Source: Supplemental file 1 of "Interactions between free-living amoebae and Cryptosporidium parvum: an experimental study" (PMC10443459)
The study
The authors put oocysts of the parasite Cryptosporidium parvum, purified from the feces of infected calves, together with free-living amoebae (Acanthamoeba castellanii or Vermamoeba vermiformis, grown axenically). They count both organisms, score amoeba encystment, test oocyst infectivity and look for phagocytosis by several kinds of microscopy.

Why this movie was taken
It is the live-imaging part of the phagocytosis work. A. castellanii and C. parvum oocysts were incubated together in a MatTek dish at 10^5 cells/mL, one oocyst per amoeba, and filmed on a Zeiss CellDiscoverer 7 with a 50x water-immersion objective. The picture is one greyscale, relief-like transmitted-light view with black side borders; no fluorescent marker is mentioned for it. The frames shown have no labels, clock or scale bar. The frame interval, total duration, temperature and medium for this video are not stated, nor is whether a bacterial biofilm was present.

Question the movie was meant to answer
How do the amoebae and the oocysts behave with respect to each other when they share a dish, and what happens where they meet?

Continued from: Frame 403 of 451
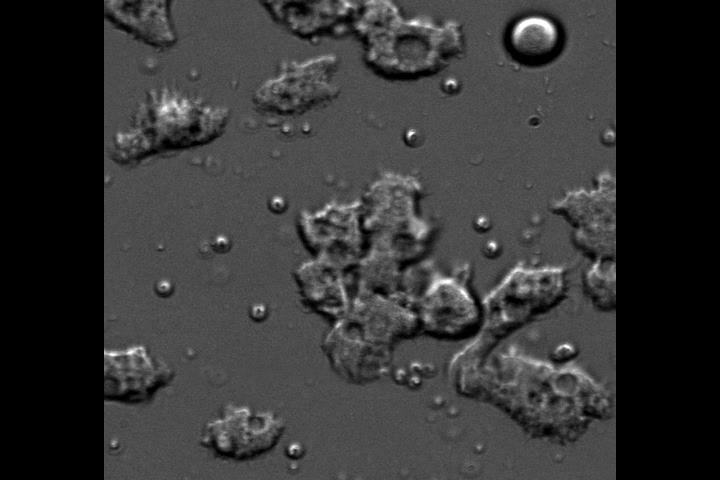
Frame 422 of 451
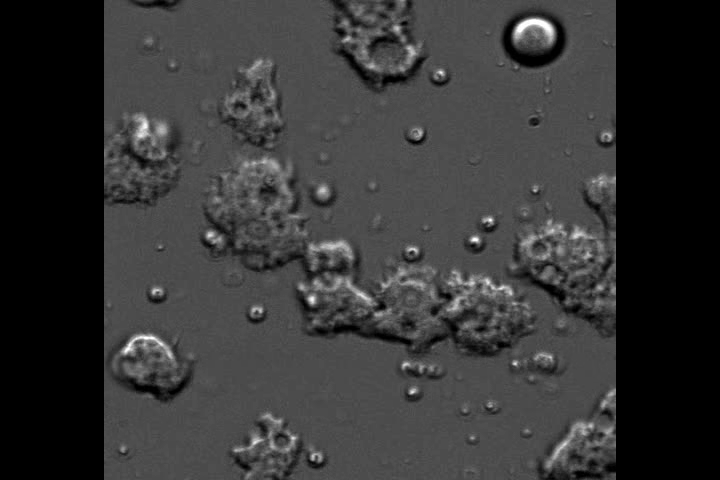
The cluster opens into a chain as its amoebae pull apart and crawl outward. The neck to the lowest cell breaks: its owner swings to the right-hand cells, first trailing a blurred lobe, so this was a separable contact, not fusion. The lowest cell withdraws, leaving outside it a granular body larger than an oocyst. As the upper central cell retreats, an oocyst is uncovered within about half an oocyst width of where that cell had covered one, strong evidence for concealment over retention. That cell then flattens leftward against two oocysts at its lower edge, while a blurred sphere appears on the opposite side, possibly one it carried. The chain's left cell holds a bright refractile body near its margin, probably the oocyst last seen beside the lower central amoeba.

The compact cell respreads, first with a curled projection, then with acanthopodia, so it was not encysting. The flat cell beside it shows a concentric ring, probably the nucleus and its large nucleolus, not an enclosed oocyst.

A rounded, blurred body stands out again at the spiky left amoeba's edge, then becomes bright lumps as the cell wraps or carries it, probably the compact body lying partly on top. Two small refractile particles vanish as the upper-left amoeba passes; uptake remains possible, but no enclosing vacuole is clear.

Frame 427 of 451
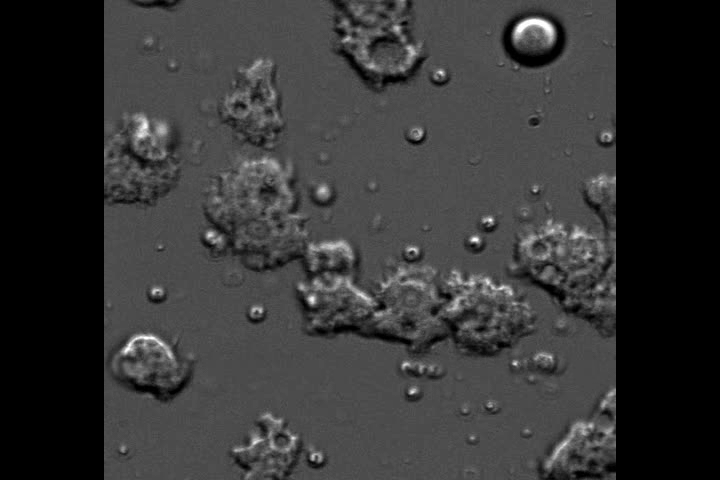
The amoebae and oocysts show no visible change over this interval. The acanthopodia of the chained cells, the curled edge of the lower-left amoeba and every clear vacuole keep the same outlines, although all of these remodelled between earlier time points. As in the previous still stretches, this is probably one recorded moment held over several video frames, not a halt in actin turnover or water expulsion.

The contacts seen here therefore have no measurable duration. The two oocysts at the lower edge of the flattened left-hand amoeba, the blurred sphere on its opposite side and the oocyst just above the chain cannot be counted as stably attached, and none is visibly being enclosed by a cup. The bright lumps on the spiky left amoeba also stay unresolved between surface carriage, partial wrapping and uptake.

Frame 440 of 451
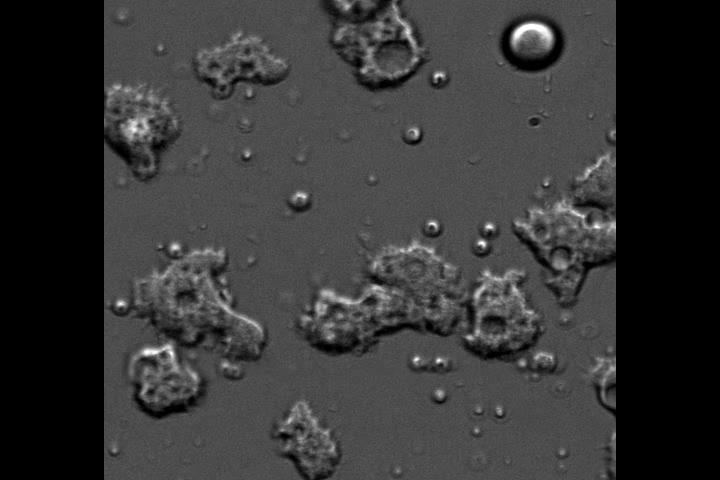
The chain breaks into smaller groups as its amoebae crawl apart, and most of the contacted oocysts are pushed aside or left behind. The flattened left-hand amoeba detaches and moves down to the lower-left amoeba, drawing out a smooth lobe. The blurred sphere beside it stays behind as a sharply focused free oocyst, so carriage or drift above the substrate fits better than retention. One free oocyst is pushed left and another down to the lobe's edge. Two oocysts at the flattened cell's left margin are covered as it advances; one emerges along the upper edge, but the other is not seen again, a new uptake candidate with no visible cup or vacuole.

Small refractile particles lie in the space vacated by the upper-left amoeba, weakening my earlier uptake suggestion. The spiky left amoeba keeps its bright, blurred lump and draws out a tail without releasing the compact body, so engulfment remains possible but unproven.

The lower amoeba's clear vacuole disappears while one appears in the right-hand cell of the chain, again fitting unsynchronized contractile cycling. The right-hand amoeba retracts a tapered tail, and the round clear body inside it is probably a filling vacuole rather than an oocyst.

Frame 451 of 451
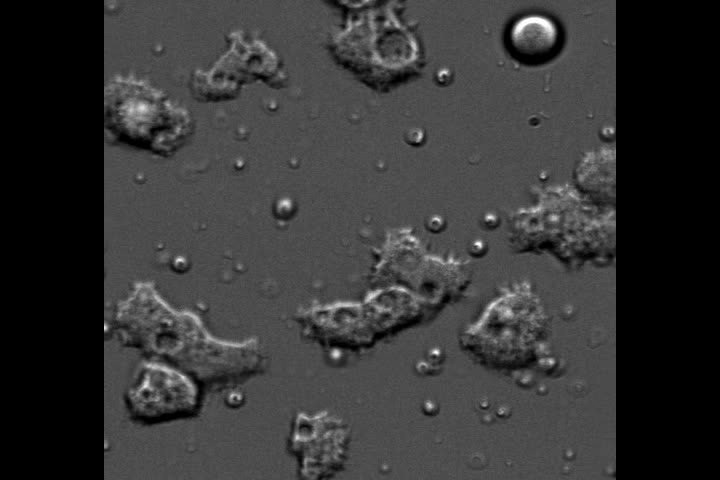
The amoebae end the movie still crawling and parting, and their last contacts again leave oocysts outside. The left-hand amoeba spreads into a broad, thin sheet with smooth, concave edges, probably held taut between adhesions. Behind its retreating margin the upper oocyst stays free, and the one that touched its lobe now lies in sharp focus below it.

The right-hand cell of the chain detaches without fusing and loses its clear vacuole; what crowds its rear is the granular body and smaller particles, not clear oocysts. A bright, blurred oocyst appears below the chain's left cell, which had held a refractile body within its outline earlier, so it was probably carried there and shed rather than retained. Next to the chain, an oocyst pair turns without entering.

The right-hand amoeba pulls in its tail, and its round clear body is no longer distinct, supporting a vacuole rather than an oocyst. The spiky left amoeba retracts its tail but keeps the bright lump, so the compact body's fate stays open.

Across the movie, contact mainly moves, covers and releases oocysts. A few disappearances remain unresolved, so rare uptake cannot be excluded.

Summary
*Acanthamoeba castellanii* trophozoites crawl among *Cryptosporidium parvum* oocysts, which cannot move themselves. Broad fronts bearing acanthopodia, probably driven by actin assembly, advance while rears retract into tails, so encounters depend mainly on amoeba movement. No clock or frame interval is given, so times are frame numbers. The file holds 80 distinct moments, each repeated for about six frames (about three before frame 32), so the still intervals (frames 349, 403 and 427) are repeats.

At frame 1, most oocysts lay free. By frames 58–115, amoebae were overrunning oocysts that later lay free; one was followed at a cell's edge and displaced by more than three oocyst widths. By frame 229, two earlier uptake candidates had reappeared or been shed, and frames 238–241 repeated that pattern. One amoeba rounded up by about frame 313 and had flattened by frame 343, without visible cleavage or a cyst wall.

The upper central amoeba dragged or pushed a compact body (frame 334), then released it (frame 343). The amoebae formed a ring (frame 380), crowded together (frame 391) and dispersed (frames 398–451). Clear vacuoles emptied and refilled in many cells, consistent with contractile vacuoles expelling water.

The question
The movie answers the question partly. It clearly shows that amoebae repeatedly touch, cover and push oocysts, and very probably carry them on the surface, and that many emerge outside the cells (frames 58, 115, 229, 241, 422 and 440). One covered oocyst reappeared within about half its width of where it had been (frames 374–409). Near-encirclement by several amoebae did not force uptake (frames 380–398). Adhesion therefore seems weak or brief, though the unknown frame interval prevents timing contacts.

Phagocytosis is neither demonstrated nor excluded. A bright oocyst within the lower central amoeba's outline (frame 391) probably passed to a neighbour and was shed by frame 451, though its identity is not continuous. Other losses remain unresolved, including one oocyst near the small left amoeba (frames 259–300) and one of two covered by a flattened cell (frames 427–451). I saw no definite phagocytic cup or vacuole enclosing an oocyst. One focal plane cannot separate inside from above or below, and the movie cannot show oocyst death or digestion.

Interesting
1. Amoebae repeatedly join and separate without evident fusion (frames 58, 300 and 380–451). This could be chance collision or transient adhesion. I am confident of the separations, but not of any attraction. Tracking at several densities against a random-motion model, with two membrane dyes, would test attraction and fusion.

2. A compact body about twice as wide as an oocyst was handled by several amoebae, dragged, then merged in view with the spiky left amoeba (frames 334–398). A rounded, out-of-focus body stood out there again (frames 410–433), and a bright lump remained at frame 451. It could be a rounded amoeba or cyst being carried, wrapped or engulfed; the return of its outline favours carriage on top at that stage. I am confident it was displaced, but not of its identity or fate. Confocal stacks with cyst-wall and membrane stains would help.

3. Clear vacuoles in other cells came and went between successive recorded moments, out of step, yet the uppermost amoeba kept one about as wide as two oocysts in nearly every moment when that part of it was in view (frames 1–451). Repeated refilling to the same size before each exposure is unlikely, so this may be a stalled contractile vacuole or a digestive one; my confidence in which is low. Timed imaging across osmolarities, with an acidity dye, would distinguish these.

